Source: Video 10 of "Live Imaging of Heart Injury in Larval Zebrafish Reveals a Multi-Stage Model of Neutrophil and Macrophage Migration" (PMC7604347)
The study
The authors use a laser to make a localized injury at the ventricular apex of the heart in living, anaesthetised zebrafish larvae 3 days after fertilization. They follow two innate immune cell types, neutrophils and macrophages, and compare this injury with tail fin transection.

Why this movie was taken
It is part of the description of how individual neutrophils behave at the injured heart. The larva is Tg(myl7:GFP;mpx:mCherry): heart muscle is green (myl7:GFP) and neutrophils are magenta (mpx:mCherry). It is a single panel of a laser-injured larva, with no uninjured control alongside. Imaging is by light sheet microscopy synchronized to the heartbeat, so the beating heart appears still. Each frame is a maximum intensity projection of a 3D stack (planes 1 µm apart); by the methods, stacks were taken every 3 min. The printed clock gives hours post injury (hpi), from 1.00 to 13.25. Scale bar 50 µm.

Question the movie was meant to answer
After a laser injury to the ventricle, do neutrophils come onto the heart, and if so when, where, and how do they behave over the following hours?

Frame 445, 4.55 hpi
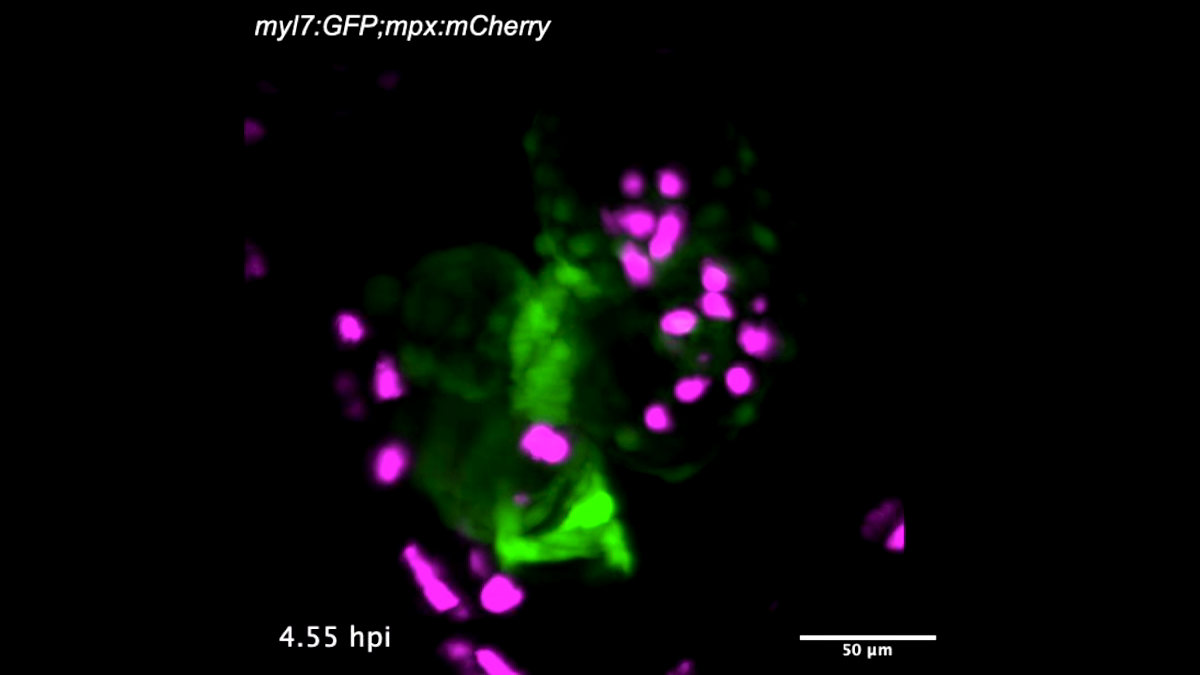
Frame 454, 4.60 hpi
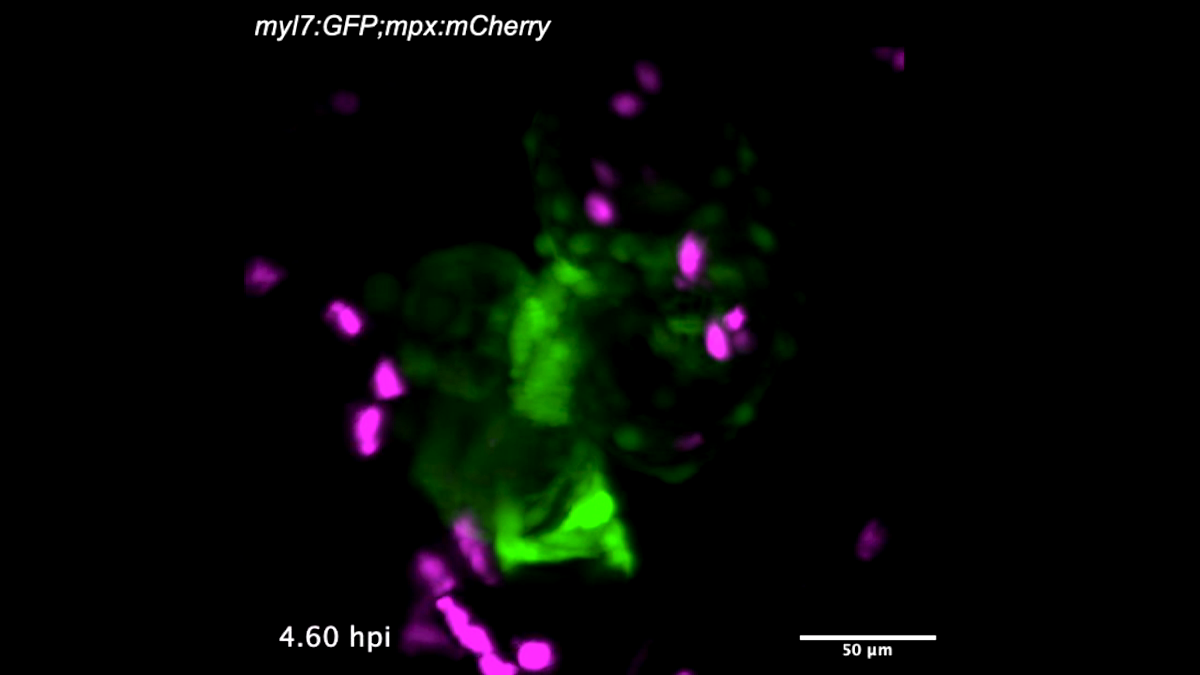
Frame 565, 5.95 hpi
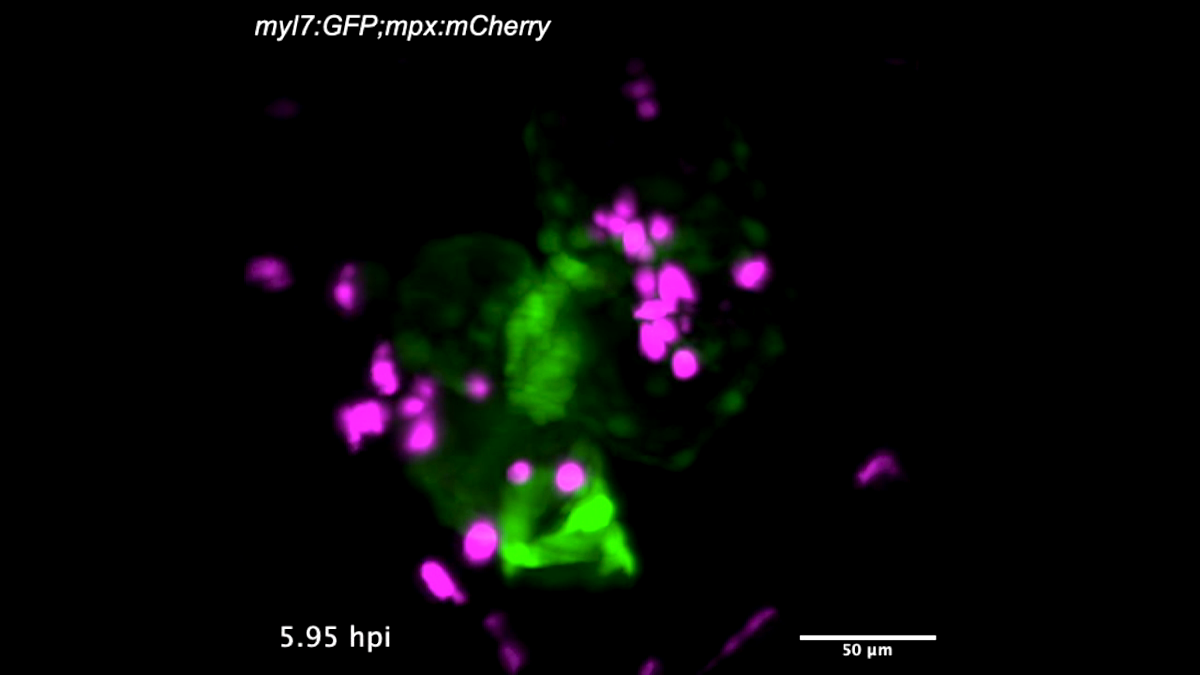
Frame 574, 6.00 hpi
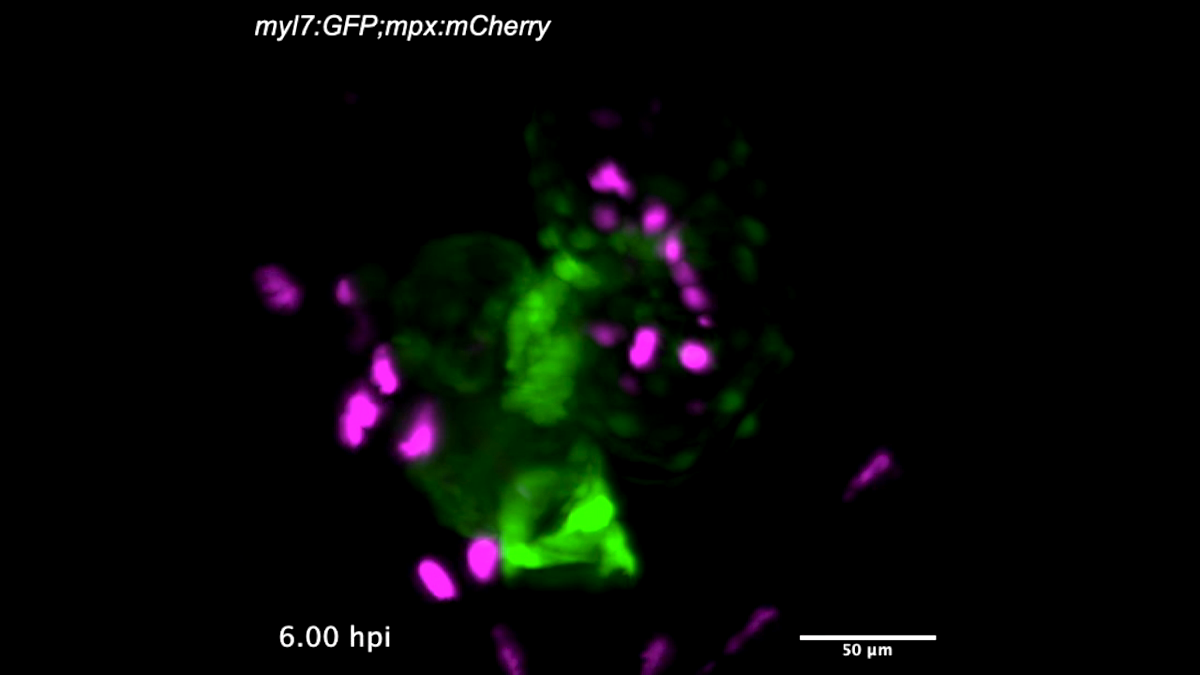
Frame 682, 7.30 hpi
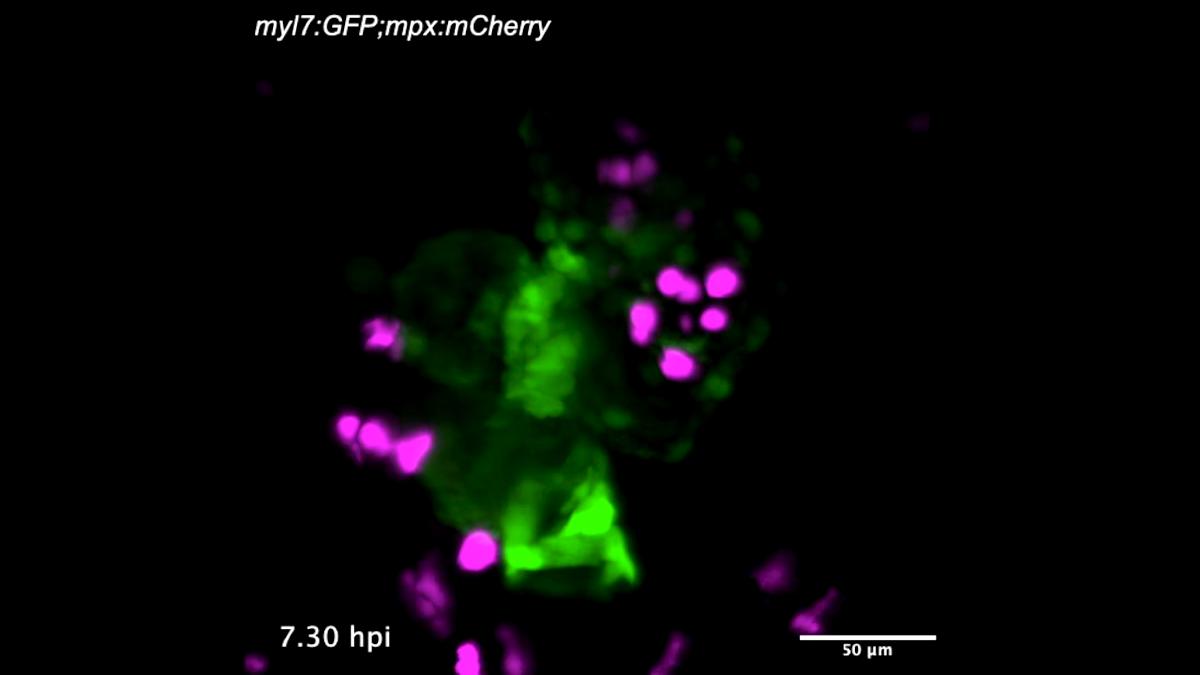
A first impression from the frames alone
Long-held neutrophils sit on the two muscle borders of the lesion, not in its middle, one cell per site. Seen: one neutrophil is held from about 4.45 to 9.25 hpi on the side away from the outflow. A second is held from about 5.8 to 8.15 hpi on the outflow side. GFP-positive muscle lies beside each, and the margin between them is dim or indented. Neighbours come within a cell length but move on, so each site usually holds one cell. Inference: the target may be border-zone cardiomyocytes, debris at the border or a macrophage there, not the dead core. Single occupancy suggests a small local target, not a broad gradient that would crowd cells. Cell swaps near 5.1 and 7.0 hpi cannot be excluded.

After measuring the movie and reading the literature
Neutrophils linger beside and between heart wound edges
In one injured zebrafish heart, single neutrophils stayed for hours at two spots beside the edges of the muscle wound, but other spots between the edges and away from the muscle were held just as long, so the wound edge is not shown to be a special target.

The edge-only reading fails on a count. I scanned this movie for spots that stayed filled by neutrophil signal for at least an hour. There are nine. Three are at the two lesion edges described by the first reader; six are not, including the longest, 2.85 hours at a point 23 um from the muscle signal, and one near the outflow base 65 um from the arrowhead. Tests that would settle the matter, depth in the 3D stack and a death or macrophage label in the same fish, cannot be run on this file.

What was seen at the edges is nonetheless real. After the laser wound a dim gap lies between two GFP-positive lobes, with the arrowhead pointing into it. From about 4.4 to 9.2 hours a neutrophil is nearly always at the upper lobe, and from 5.7 to 8.1 hours one sits against the lower lobe. Both patches keep the area of one cell and lie within 0.4 to 7 um of the muscle in projection. They are slow: 0.2 to 0.7 um/min on unmerged frames. Drift and repeated frames do not explain this. The upper hold may be more than one cell: it merges with a visitor near 5.1 hours and moves about 11 um near 6.9 hours, further than the muscle did.

The gap between the lobes was filled in 96% of frames from 5.8 to 8.15 hours and 100% from 8.2 to 9.25, often by more than one cell. The lower-edge cell leaves this group and later rejoins it. The arrowhead tip itself is mostly empty after 5.8 hours, which may explain the first reader's impression. The group lies along the corridor used at 1 to 2.5 hours, so it may be partly on the pericardial wall; that would soften the argument against an edge preference.

The simplest account is the paper's: neutrophils swarm at the lesion, stay 178 +/- 37 minutes on average, and leave. Dying muscle rings the lesion in Figure 1E, so a border target is possible, but its role is untested here. In Video 12, the one other movie able to show held neutrophils, no spot near the lesion was held (3-8% occupancy, 1-13 hours), while the same mask found spots held 33-65% of the time elsewhere. That fish has few neutrophils at its lesion, so this is a weak negative.

Verdict: two singly occupied edge sites in one larva. An edge preference, and any cause of it, is not supported. Low interest.

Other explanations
(1) Border-zone dying muscle or debris holds neutrophils, about 12%. For: TUNEL-positive cells border the lesion at 2 hpi (Fig 1E), nfkb:GFP at its border at 24 hpi (Fig 1F), acridine orange ring (legend). Against: 6 of 9 holds are not at the lesion edge, the longest 23 um from GFP. Needs a death label in the same fish; cannot be run. (2) Projection: cells on the pericardial wall, about 35% for the gap group and 10-15% for edge cells (overlaps with the others). For: gap site lies in the corridor used at 1-2.5 hpi. Against for the lower cell: inside that corridor and beside GFP. Needs the 3D stack; not available. If the gap group is on the wall, the edge idea is weakened less than the 9-hold count suggests. (3) A macrophage at each edge, about 5%: paper saw no notable neutrophil-macrophage interactions on the heart; macrophages in Video 12 form one mass. No macrophage label in this fish. (4) Drift, repeated frames or saturation, below 3%: drift a few um; cells change shape at each time point.

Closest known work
Nearest: PMC7604347 (opened, source): same movie; swarming, apex localization and residence times reported; edge-versus-gap position not. PMC8601713 (opened, passages): same line and injury, neutrophils cluster specifically at the injury site with time-coloured positions (Fig 1D not viewed). PMC8298094 (opened, passages): a rounded, non-motile pioneer neutrophil becomes the focus of a larval wound swarm; here the group sits in the gap, not around the edge cells. PMC13245898 (opened, passages): neutrophil behaviour near the border zone of adult heart explants, different stage and time scale. PMC12019606, PMC6856356, PMC7372224: search abstracts only. Left as new: only that in one larva two edge spots were held by single slow cells.

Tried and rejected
Repeated frames: time points occur every ~4-6 file frames and differ. Lobe drift is too small to make the holds. First speed estimate was inflated by merged cells (upper only 38% single) and is replaced by unmerged pairs. Whole-field scan failed on memory, then included the printed clock and stopped early; a check is the clean run. Distances in a check are for the best-filled circle, not the cell centre, so edge sites read 7-10 um there against 0.4-7 um in a check. Video 12 first ran out of memory, repeated on a crop. Detection control: the same mask finds spots occupied 33-65% of the time elsewhere in Video 12 against 3-8% near the lesion over 1-13 hpi. Random-placement test across larvae: not possible with one suitable larva. Five searches found no edge-docking report in titles and abstracts.

